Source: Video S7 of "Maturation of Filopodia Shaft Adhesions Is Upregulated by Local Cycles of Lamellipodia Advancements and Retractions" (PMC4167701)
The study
The authors film fibroblasts spreading on fibronectin-coated surfaces and follow the integrin adhesions that form along filopodia, together with the movements of the lamellipodium (the sheet-like cell edge) near them.

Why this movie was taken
It follows one filopodium adhesion, inside the white rectangle (about 1.3 x 4.4 µm), at the edge of a living, untreated rat embryonic fibroblast (REF52) on fibronectin-coated glass. The cell stably expresses β3-integrin-EGFP (green, marks integrin clusters in cell-substrate adhesions). Red is DiI, a lipid dye that stains the cell membrane and shows the cell edge. Single panel, confocal overlay of both colours, 37°C, 20 s per frame. The printed clock runs from 0 to 780 s; recording began about 40 min after plating (the caption gives 40 min 20 s to 53 min 40 s, slightly longer than the clock). Scale bar 5 µm.

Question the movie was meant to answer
What happens over time to the β3-integrin adhesion in the boxed region, and how does this relate to the movement of the cell edge there?

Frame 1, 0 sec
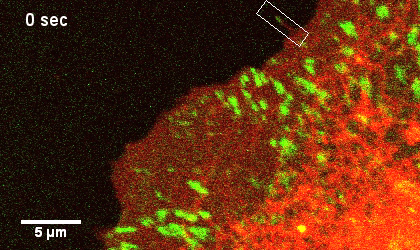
This fibroblast is spreading on fibronectin by pushing its membrane outward with polymerising actin, while integrins grip the matrix and link it, through adaptors such as talin and vinculin, to the actin cytoskeleton. In other work, adhesions that bear actomyosin tension grow and elongate along the pulling direction, whereas unsupported ones turn over. Filopodia, thin protrusions built on bundled actin, can carry integrin clusters ahead of the lamellipodium. The experiment asks what becomes of one such cluster, and whether the sheet-like edge moves with it.

About 40 min after plating, the cell is already well anchored: β3-integrin has gathered into many elongated adhesions behind the edge, mostly pointing outward, as expected if they are under tension. DiI is dim across the broad, thin margin and strong in the cell interior, which is probably thicker and richer in internal membranes. In the boxed region, a small, faint β3-integrin cluster sits roughly 1.3 µm beyond the main edge, joined to it by a thin, faint DiI-stained process and with no visible membrane beyond it, consistent with a cluster at or near the tip of a slender filopodium. It is far smaller and dimmer than the established adhesions, so it is probably young, though one frame cannot show its age or whether the edge is advancing.

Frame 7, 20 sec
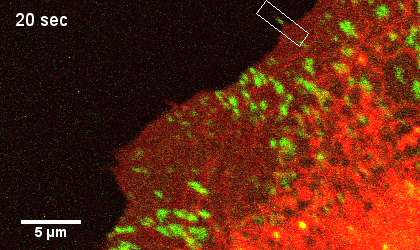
The lamellipodium has pushed outward along the boxed filopodium while its β3-integrin cluster stayed almost where it was. The membrane inside the box now reaches about 1 µm further, close to the base of the cluster. Such an advance in 20 s fits actin polymerising against the membrane, though one interval cannot separate sustained growth from a brief fluctuation. The cluster is still small and dim, so substantial integrin recruitment is not yet evident. Its near-fixed position suggests that it is bound to fibronectin.

The margin is not advancing everywhere: other stretches draw back slightly, and a short membrane spike has appeared elsewhere along the edge, so protrusion is controlled locally. The large adhesions hold position and shape while DiI-stained membranes in the interior rearrange around them, probably through organelle and vesicle movement. This contrast argues that the edge changes are real cell motion, not stage drift.

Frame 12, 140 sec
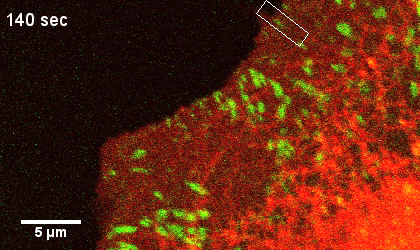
The lamellipodium has overtaken the boxed filopodium, and the β3-integrin cluster now beneath it brightened briefly but did not go on growing. DiI-stained membrane passed the cluster by 40 s and neared the outer end of the box by 60 s, then drew back by about 0.8 µm, leaving the edge still beyond the cluster. The first push was probably driven by Arp2/3-branched actin. As the edge passed, the cluster's signal above background nearly doubled, peaking at 60 s, and by 140 s it had fallen back to about its starting level. Established adhesions did not brighten with it, so a focus change is an unlikely cause; integrin was probably recruited under the fresh lamellipodium and then lost. The cluster stayed in place, supporting a bond to fibronectin. It may give the actin network a foothold, but this timing alone cannot show that it guides the edge.

Elsewhere, a neighbouring lobe advanced by one to two micrometres, and a β3-integrin spot just inside its margin brightened while another appeared near a former spike. The stretch between this lobe and the box retreated, again showing local control.

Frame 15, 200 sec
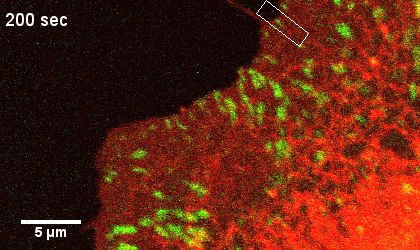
A new filopodium has formed beside the boxed adhesion while the lamellipodium there keeps drawing back. By 160 s a thin DiI-stained process reaches almost 3 µm from the margin and leaves the field, roughly in line with the box, and it persists to 200 s. It extends well beyond any position the edge has reached here, so it is not simply membrane left behind by retraction. Such speed fits actin bundle elongation, although a filopodium already above the glass could instead have swung into focus. It carries no obvious β3-integrin, so it is not visibly anchored.

Inside the box the edge retreats by a further 0.3 µm, to within about 0.4 µm of the β3-integrin cluster, without uncovering it. The cluster stays in place, small and faint. It is neither clearly growing nor disassembling, so neither the lamellipodium's passage nor this partial return has produced obvious maturation. The neighbouring concave margin has drawn back about half a micrometre, stopping close to established β3-integrin adhesions, which probably resist further retraction.

The distant lobe keeps spreading on its upper side, and the β3-integrin cluster just inside its margin has enlarged slightly, suggesting further recruitment. A short spike has also formed lower on that lobe.

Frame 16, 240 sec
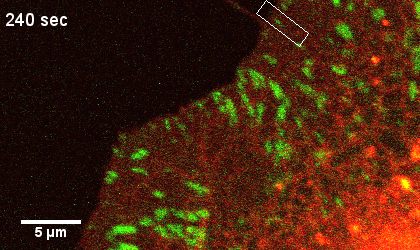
The distant lobe is redirecting its spreading: its upper corner has retracted by about a micrometre while its lower margin has advanced by a similar distance, engulfing the area where the short spike stood. Actin-driven protrusion has probably strengthened on one side while contraction or lost support pulls in the other. The retracting edge has stopped near a β3-integrin cluster that stays in place and looks brighter, consistent with an adhesion resisting retraction. The upward spreading noted earlier was therefore transient.

At the box, the lamellipodium recovers about half a micrometre of the ground it had given up, so retraction there has turned back into protrusion. The β3-integrin cluster remains small, faint and fixed behind it, so maturation is still not evident. The neighbouring filopodium persists without obvious integrin, and the concave margin below it also advances, by half a micrometre or more in places.

DiI dims throughout the interior while adhesions look crisper, which suggests focus has moved closer to the glass; membrane loss or a general gain of integrin should not be inferred, and the brighter cluster may partly reflect this.

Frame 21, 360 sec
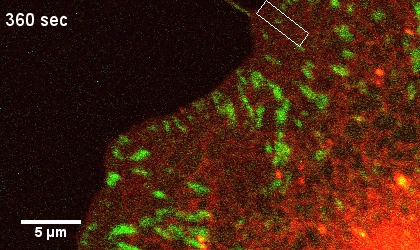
The edge beside the box has resumed protruding while the β3-integrin cluster it overtook shows no sign of maturing. The margin held or drew back slightly until 320 s, then advanced roughly 1 µm within 40 s. It had paused level with a small β3-integrin spot outside the box, which now lies behind it; that spot may have limited retraction. The boxed cluster stays in place and is somewhat fainter after 300 s, suggesting integrin loss. Several established adhesions dim by a similar fraction, however, so bleaching or a local focus change could explain much of this.

The neighbouring filopodium now shows weak β3-integrin signal along its shaft. This rises steadily from about 260 s, while the margin beside it was still holding or drawing back, so integrin arrives before the new advance. Without a discrete cluster, this could be integrin carried in its membrane rather than an adhesion.

The distant lobe's upper corner briefly notched around 280 s, then refilled into a rounded front. An adhesion behind its side margin has brightened, and small clusters appear in its recently advanced lower margin, so adhesion there follows protrusion, probably stabilising it.

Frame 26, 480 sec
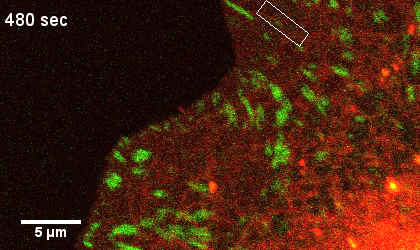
The lamellipodium is now spreading along the neighbouring filopodium, whose β3-integrin has gathered into a clear linear adhesion. Near the box the margin advanced about 2 µm, fastest up to 420 s and slowly since, so membrane now surrounds much of the visible shaft. Meanwhile the weak shaft signal became bright and sharp, with its inner end almost fixed. This favours integrin binding fibronectin over the passive membrane carriage I considered earlier, probably reinforced by talin and tension from actin. Protrusion and recruitment overlap, so the movie does not show which drives the other.

The boxed cluster has not followed that path: it stays in place but is barely detectable, supporting turnover, while the advancing edge evidently does not need it to be strong.

The distant lobe's rounded upper front collapsed by 400 s, its edge pulling back to small β3-integrin clusters and then holding, again consistent with adhesions limiting retraction. Two adhesions behind it now look broader, perhaps through further recruitment.

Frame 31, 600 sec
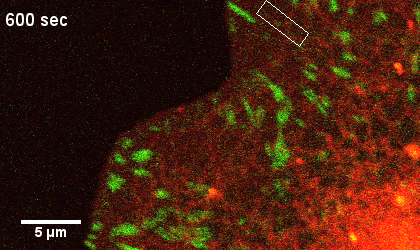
The boxed β3-integrin cluster has now effectively disassembled beneath the lamellipodium: a trace remains at 480 s, but none stands out from background by 600 s. Nearby small spots behind the margin also fade, while the bright adhesion on the neighbouring filopodium persists, so general loss of signal is an unlikely explanation. The two adhesions therefore had opposite fates; perhaps only the second gained enough actin-linked tension and adaptor protein to be stabilised. Its outer tip has shifted slightly inward, consistent with traction, though the change is small.

The edge here advanced about 0.7 µm by 520 s, then eased back slightly without collapsing, so the boxed adhesion is not required to hold it. A tiny new integrin spot appears just inside the margin by 560 s, suggesting fresh adhesion after protrusion.

Meanwhile the distant lobe's lower edge retracted early, stopping at small integrin clusters. Its upper shoulder and the adjoining margin advanced mostly after 560 s, passing a stationary DiI spot, even as several small adhesions there faded.

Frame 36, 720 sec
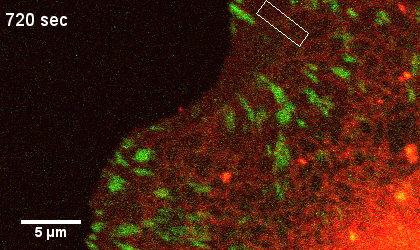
The cell is filling in its concave margin below the box, while the boxed site stays without a detectable β3-integrin cluster. The hollow rounds out as membrane advances by roughly 0.5-0.8 µm, mostly after 640 s, probably through local actin polymerisation. The loss of the boxed adhesion therefore looks lasting, and the lamellipodium continues to cover that site without it.

The neighbouring filopodium's adhesion remains bright and nearly fixed, although the edge beside its outer tip eases back a little. A faint integrin streak persists just inside this margin, so the new spot seen at 560 s was not mere flicker, though it has not clearly matured.

The distant lobe's upper shoulder reverses its recent advance, drawing back early by about half a micrometre to existing clusters, which again probably limit retraction. The stationary DiI spot that it had passed is back at the edge. Farther inside, one large adhesion thins and another group becomes diffuse, consistent with remodelling.

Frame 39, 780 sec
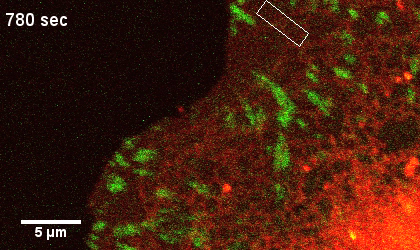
The boxed site ends the movie under stable lamellipodium with no discernible β3-integrin cluster, so the early adhesion was transient and did not re-form. The edge barely moves over this last minute, with at most a slight further filling of the concave margin; its earlier advance has slowed. The neighbouring filopodium's adhesion stays bright and almost fixed close behind the edge, which keeps the contrast in fates, though tension was not measured.

Behind the concave margin, a long adhesion redistributes integrin rather than clearly lengthening: its middle brightens while the brightest part farther inside dims by a similar amount, and its faint outer tip fluctuates about the same place. This probably reflects integrin exchange along one adhesion, with engagement strengthening on the side facing the margin. Faint clusters nearby and a short streak at the distant lobe's upper shoulder weaken without the edge collapsing, consistent with turnover of small adhesions.

Deeper inside, DiI-rich compartments keep shifting: one in the lobe moves by about a micrometre, mostly in the last 20 s, toward the adhesions at the lobe's base. Organelle traffic thus continues around nearly stationary adhesions.

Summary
The spreading fibroblast pushes its lamellipodium forward, probably by actin polymerisation, while β3-integrin clusters grip fibronectin beneath it. Clusters that bear actomyosin tension are known to strengthen, and others turn over.

At 0 s a small β3-integrin cluster sat on a filopodium about 1.3 µm ahead of the edge. The lamellipodium passed it by 40 s and neared the outer end of the box by 60 s, drew back about 1.1 µm by 200 s without uncovering it, and recovered half of that by 240 s. It advanced again from about 320 s to 520 s, then largely held. The boxed cluster stayed in place, nearly doubled in signal by 60 s, fell back by 140 s, stayed faint, and reached background at 520 s, with only a doubtful trace afterwards and none from 600 s.

A neighbouring filopodium, visible from 160 s, instead gained β3-integrin from about 260 s and built a bright linear adhesion by 480 s as lamellipodium surrounded it. The distant lobe alternated between protrusion and retraction, with its edge often stopping at integrin clusters. Several larger adhesions persisted and remodelled slowly.

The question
The boxed adhesion did not mature. It stayed nearly fixed, strengthened only while the lamellipodium first swept over it, then disassembled under the lamellipodium. The edge overtook it within 40 s, hovered about 0.4-1.5 µm beyond it until 320 s, and ended roughly 4 µm beyond it. Retractions never uncovered it, and its loss was not followed by collapse of the edge. A rise and fall over several minutes resembles non-maturing nascent adhesions in epithelial cells, which last about 6-7 min, whereas maturing ones brighten steadily (PMC8009661). Being passed by the lamellipodium is thus associated with disassembly, and the edge did not need this adhesion to hold its position.

The movie answers what happened clearly, but the relationship to edge movement only partly: one adhesion shows sequence, not cause, and bleaching and focus changes affect faint signals.

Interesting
1. The two filopodial adhesions had opposite fates. The edge reached the neighbour's outer tip by about 420 s and then stayed within about half a micrometre of it for the remaining 6 min, while its integrin signal nearly doubled; the boxed cluster was overrun and left behind. A lasting stop of the edge at an adhesion may load it and promote its maturation. This is tentative: there are two examples, and the neighbour began to gain integrin before the edge arrived. Test: score many adhesions by contact time with the edge, with talin tension sensors and local Rac photoactivation.

2. Retraction of the distant lobe repeatedly stopped at β3-integrin clusters, and those just behind its side margin brightened through about 360 s. Adhesions may resist retraction and be reinforced by the load. I am fairly confident about the stopping and moderately about the brightening, which continued after the focus shift while adhesions elsewhere dimmed; the role of load is a guess. Test: TIRF with traction microscopy, myosin inhibition and laser ablation of single adhesions.

3. Behind the concave margin, the short outer adhesions lost most of their β3-integrin as the edge moved on, while a curved adhesion just inside them persisted, with a thin tail pointing toward the margin. Adhesions along one actin bundle may survive while unlinked neighbours turn over. Confidence is high for the loss, low for the shared bundle. Test: image F-actin with photoconvertible β3-integrin, checking for exchange between neighbours.

